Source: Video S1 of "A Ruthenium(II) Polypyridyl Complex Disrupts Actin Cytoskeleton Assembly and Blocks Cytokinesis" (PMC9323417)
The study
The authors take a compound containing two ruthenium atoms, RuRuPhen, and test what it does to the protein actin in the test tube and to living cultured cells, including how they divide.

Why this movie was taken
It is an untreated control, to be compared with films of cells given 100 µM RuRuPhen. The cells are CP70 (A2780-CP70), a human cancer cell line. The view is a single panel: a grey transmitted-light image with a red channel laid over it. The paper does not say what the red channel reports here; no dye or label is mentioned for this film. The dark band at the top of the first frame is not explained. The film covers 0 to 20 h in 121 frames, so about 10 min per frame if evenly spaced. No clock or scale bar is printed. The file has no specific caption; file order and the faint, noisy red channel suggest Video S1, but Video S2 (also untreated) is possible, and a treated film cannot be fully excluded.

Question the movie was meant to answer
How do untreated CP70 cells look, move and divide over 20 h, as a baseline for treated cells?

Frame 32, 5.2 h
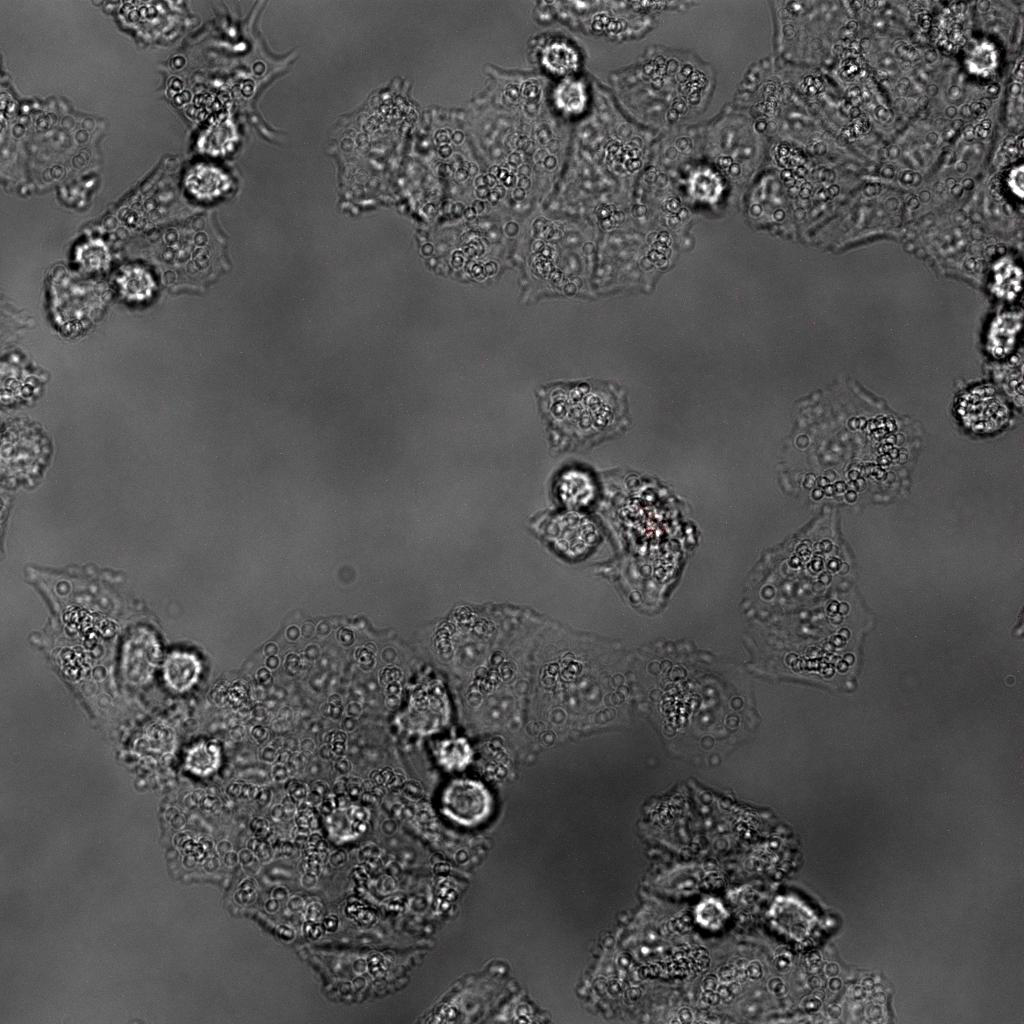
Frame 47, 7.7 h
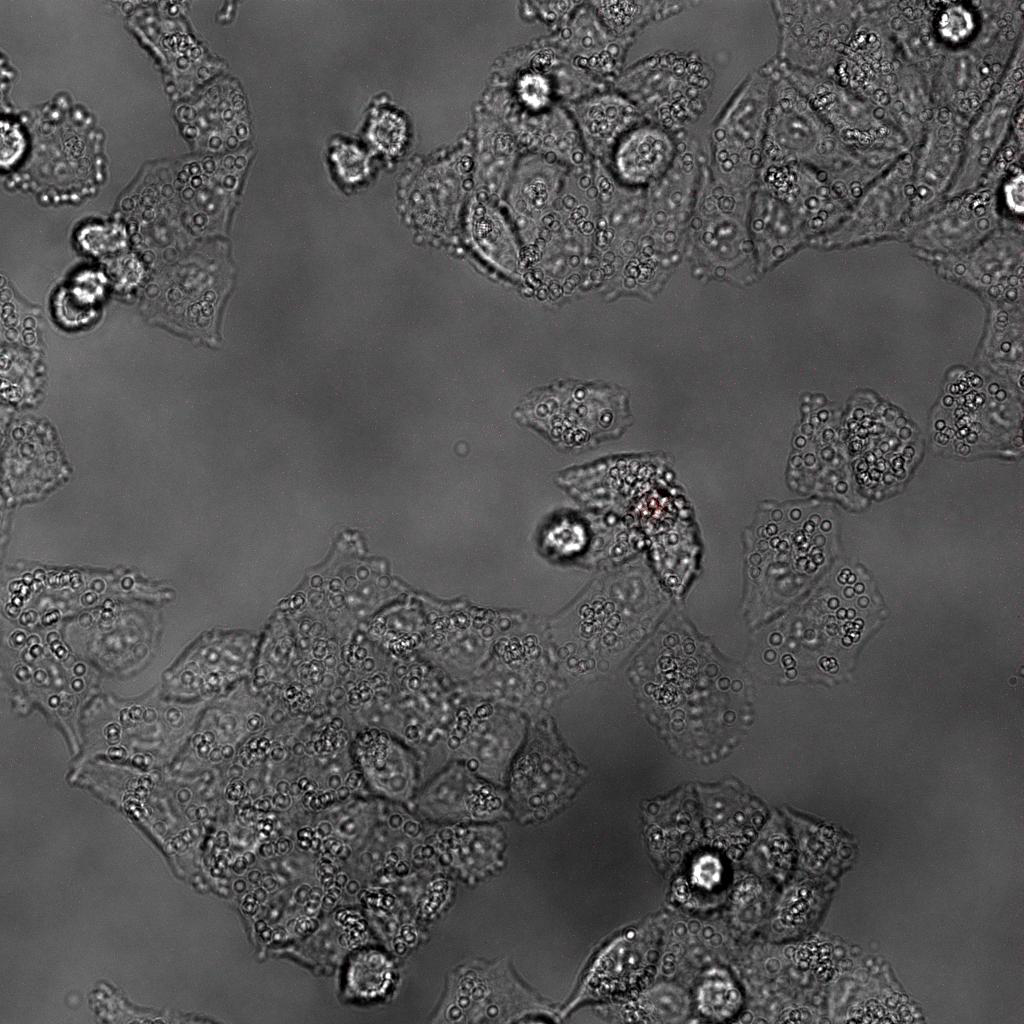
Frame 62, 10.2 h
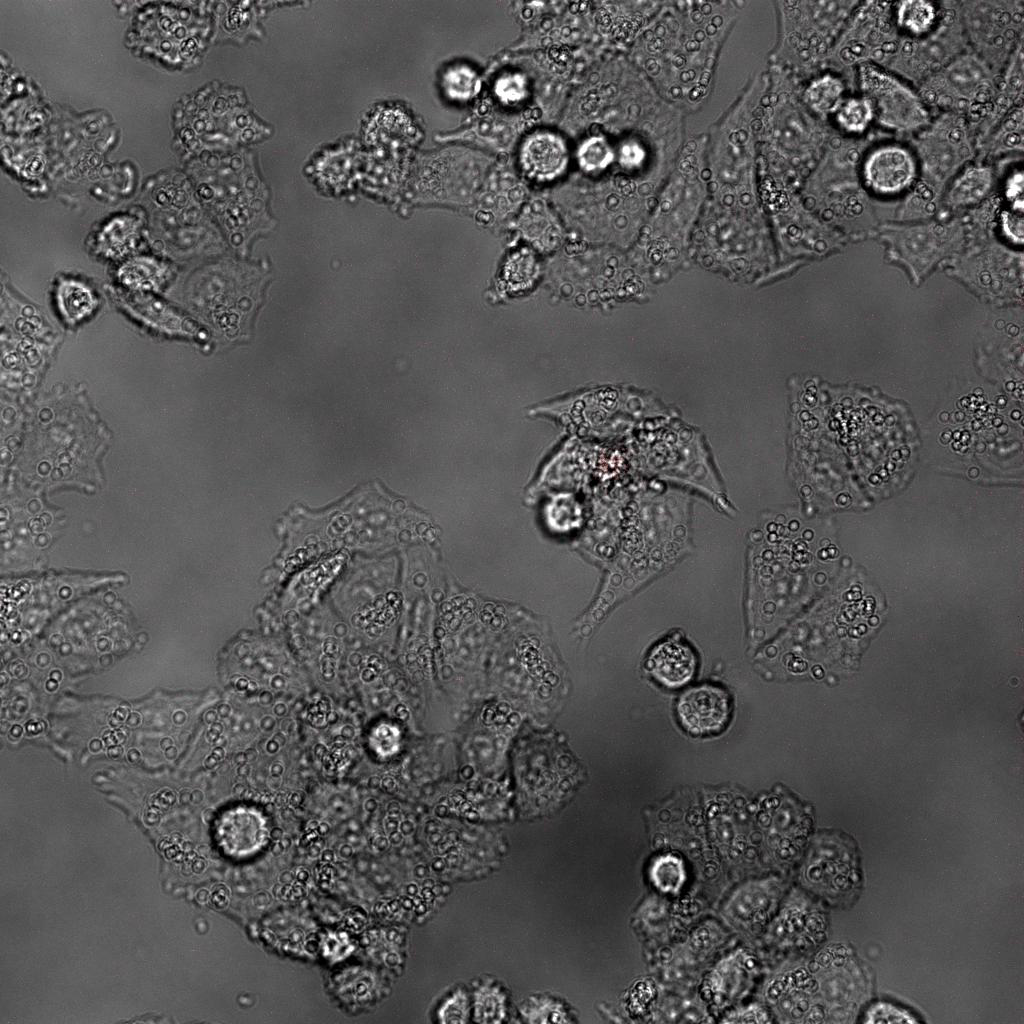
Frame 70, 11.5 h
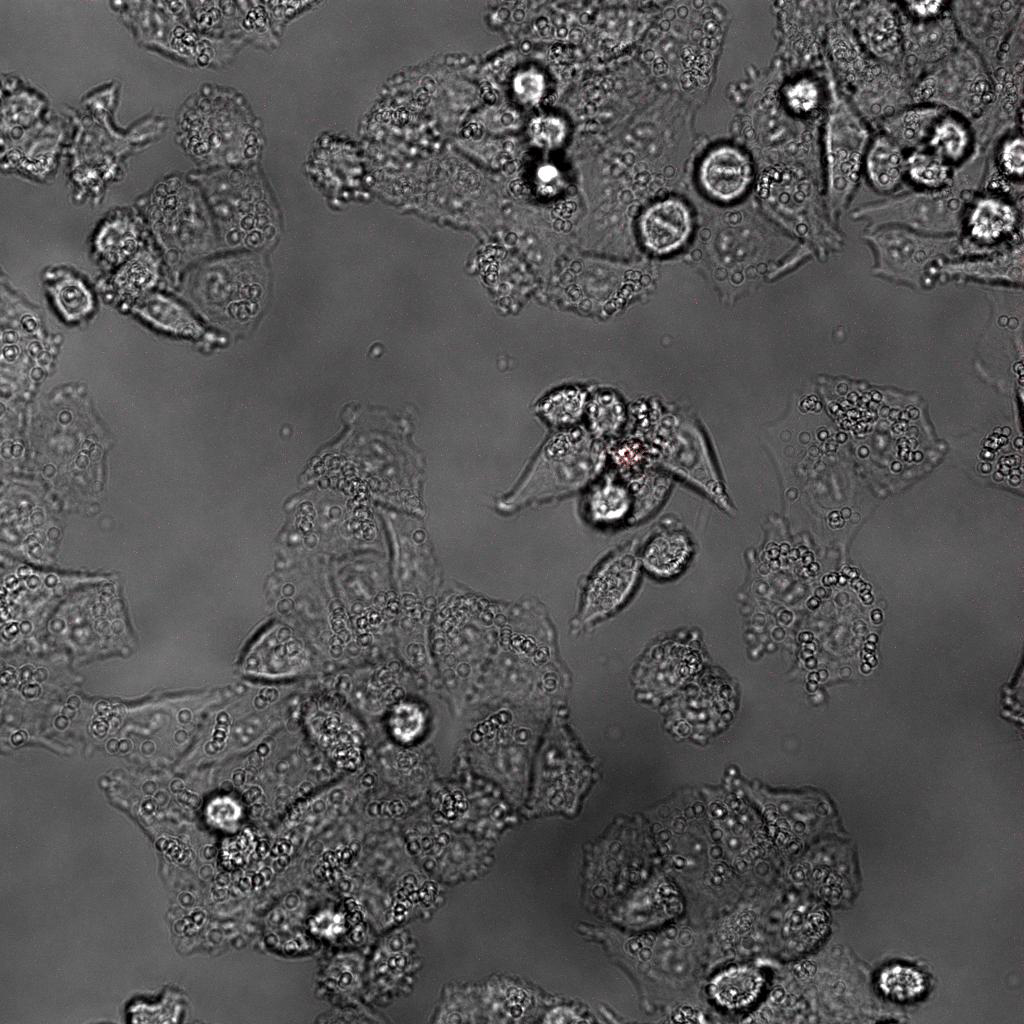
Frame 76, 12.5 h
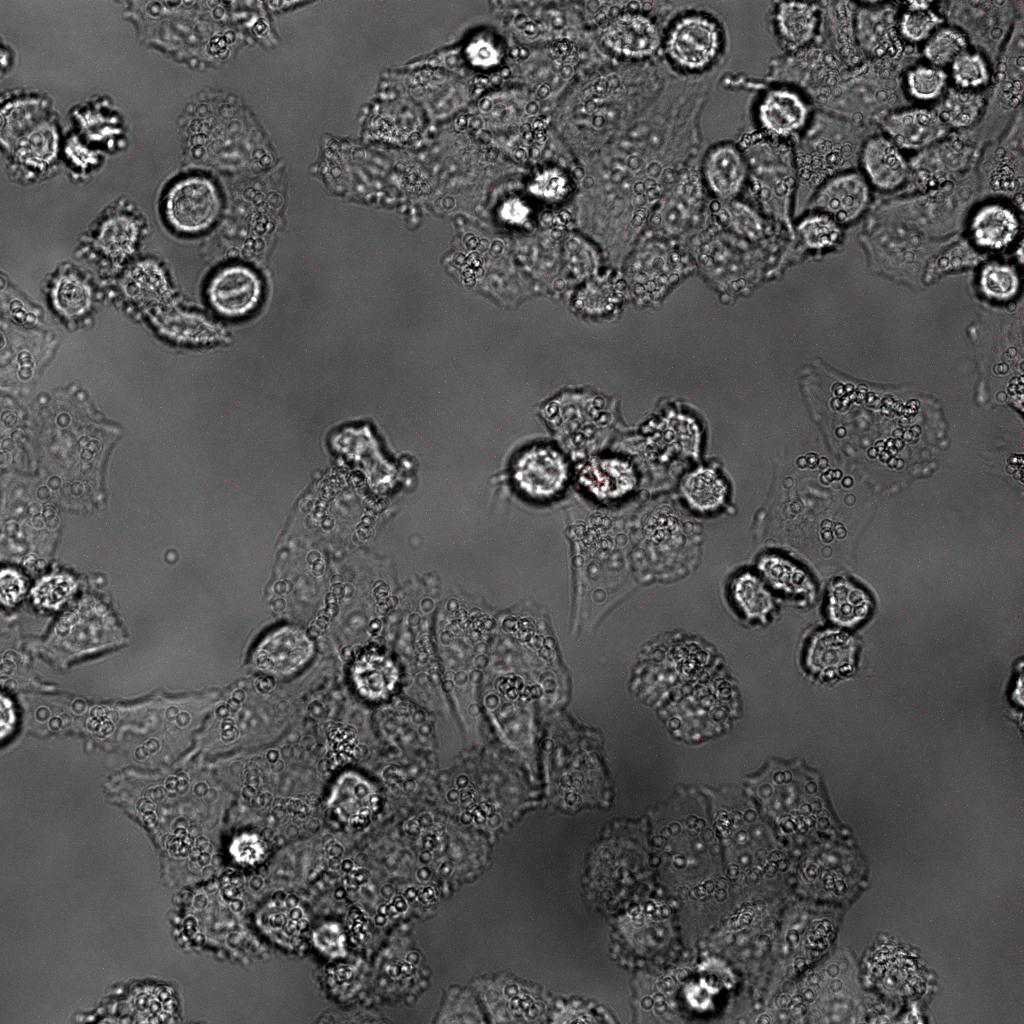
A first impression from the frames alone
A daughter that apparently never flattened for about 11 h still divided. After the division at 4.8 h one product stays a bright sphere in nearly the same place at every sampled time (5.2, 7.3, 9.7, 11.5, 13.5, 14.7, 15.7 h), is a large dark-rimmed sphere at 16.0 h, and is replaced by two small round cells by 16.5 h. Adherent cells usually need spreading to pass G1, so a whole cycle completed while round would be anchorage-independent progression inside an adherent culture. The interval, about 11.4 h, also resembles that of the well-spread isolated pair, which would mean spreading hardly sets cycle time here. Identity is inferred, because several neighbours divide beside it and the clumps overlie it from about 12 h.

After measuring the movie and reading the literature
A cancer cell completes a cycle without flattening
In an untreated dish, one newly born cancer cell was seen to stay raised and rounded against its neighbours for about 11 hours and then divide, after about the same time as one pair of flat cells nearby; this was 1 of 7 long-lived round cells checked, and no second case could be verified.

The limits first: this is one lineage. No image of the cell's underside exists and no cell-cycle marker was used, so what let it cycle is untested, and none of six other long-lived round cells checked in this film could be followed to a division.

Most cells on a dish flatten soon after dividing. The first reader saw one daughter that seemed to stay round for about 11 h and divide, but had only sampled frames. I looked at every frame.

The observation holds for that cell. Its mother divides at frame 30 (4.8 h). The lower daughter flattens within about 40 min; the upper one remains a bright, dark-rimmed ball beside or over it and stays raised to frame 97. By then it is large and smooth, and at frame 98 it is replaced by two round cells. The products of neighbouring divisions at frames 78 and 91 can be told apart from it. The interval is about 11.3 h.

A dark rim surrounds at least 61% of the cell in each frame before it divides, with window medians of 74-94%; one mitotic sphere gave 96% and one flat pair gave 16%, never above 46%. The weakest stretch is frames 77-87: the cell is oval and duller, lies under debris, and the tracker is unsteady. Radius rises from 21 to 27 px, suggesting growth, but it is level for frames 56-87 and the last step includes mitotic rounding. Another round cell did not grow over 5 h.

On timing, an isolated flat pair took about 11.2 h, but the tracked cell's own flat sister probably took about 10.2 h. One round cell cannot show that spreading has no effect.

So "one cycle completed without visible spreading" is supported; "anchorage-independent" is not shown, since the cell always touches others and may keep a small foot on the glass. None of the three other films gave a verified repeat. Long-lived round cells are in all of them, and piles of them grow in the untreated-looking one, but crowding hides individual histories.

The paper does not report the lineage. Figure S6a uses this very field as the control, with about 10-28% of cells round; Figure 5a shows a control cell that re-flattens. The nearest known result, Margadant et al. 2012, showed that cycling cells kept round by actin drugs still progress, and proposed spread or rounded cycles. Floating cancer cells also proliferate. What is left as new is one undrugged cell followed from birth to division: a new case of a known kind.

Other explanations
1. Identity swap with a neighbour in frames 74-79 or 91-98. For: divisions beside it, debris overlay, weaker tracker score. Against: products of the neighbouring divisions are seen separately and cell counts add up. Likelihood 0.08.
2. Full spreading in frames 77-87. For: rim fraction minimum 0.61, oval shape. Against: not within the flat range (maximum 0.46), no lamella seen. Likelihood 0.04. A small hidden foot under the raised body is a separate matter, cannot be tested here, is quite likely (about 0.6) and is compatible with the best explanation.
3. Dead or arrested cell that fragments or is joined by another cell at frame 98. Against: enlargement, smooth sphere, two similar products, one of which appears to flatten by frames 101-104. Likelihood 0.02.
4. Drift, focus change or repeated frames. Not supported; neighbours in the same frames are flat. Likelihood 0.005.
5. A drug effect. Against: Figure S6a labels this field Control. Likelihood 0.005.

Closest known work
Nearest: PMC3535415 (opened, passages), Margadant et al. 2012: cycling N2A, CHO and GEβ1 cells rounded with actin inhibitors still enter S and pass G2 and M; it proposes that after cytokinesis cells can commit to a new cycle either spread or rounded. Same: cycle without spreading. Differs: drug-imposed, population markers, failed cleavage as the readout. Left as new: one untreated cell of another line, staying round by itself, followed to a division into two.
PMC8124513 (opened, passages): living floating cells coexist with adherent ones in cancer lines and proliferate; C33a doubles in about 32 h in low-attachment plates against 19.4 h adherent. Differs: other lines, floating, slower; no birth-to-division lineage of a never-spread cell in the passages read.
PMC3741384 (opened, passages): GD25 cells with a defective G1 checkpoint cycle in suspension with blocked cytokinesis. Differs: suspension, abscission block.
PMC3641523 and PMC2820017 (not opened, abstracts in searches): cell-cell attachment supports matrix-independent growth.

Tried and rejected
An automatic search for round-cell lineages gave many tracks, but identities jump in crowds (strips), so it is not used as a count of cycles. Six other long-lived round cells in main, at (553,93), (724,908), (357,950), (519,180), (1007,207) and (981,42), and groups in other4 were inspected: no second complete lineage. Raw tracker radii jump in frames 77-94, so window medians with controls were used. "Anchorage-independent" and "spreading hardly sets cycle time" are both dropped as conclusions. Literature searches found no exact match, within titles and abstracts of PubMed Central only.

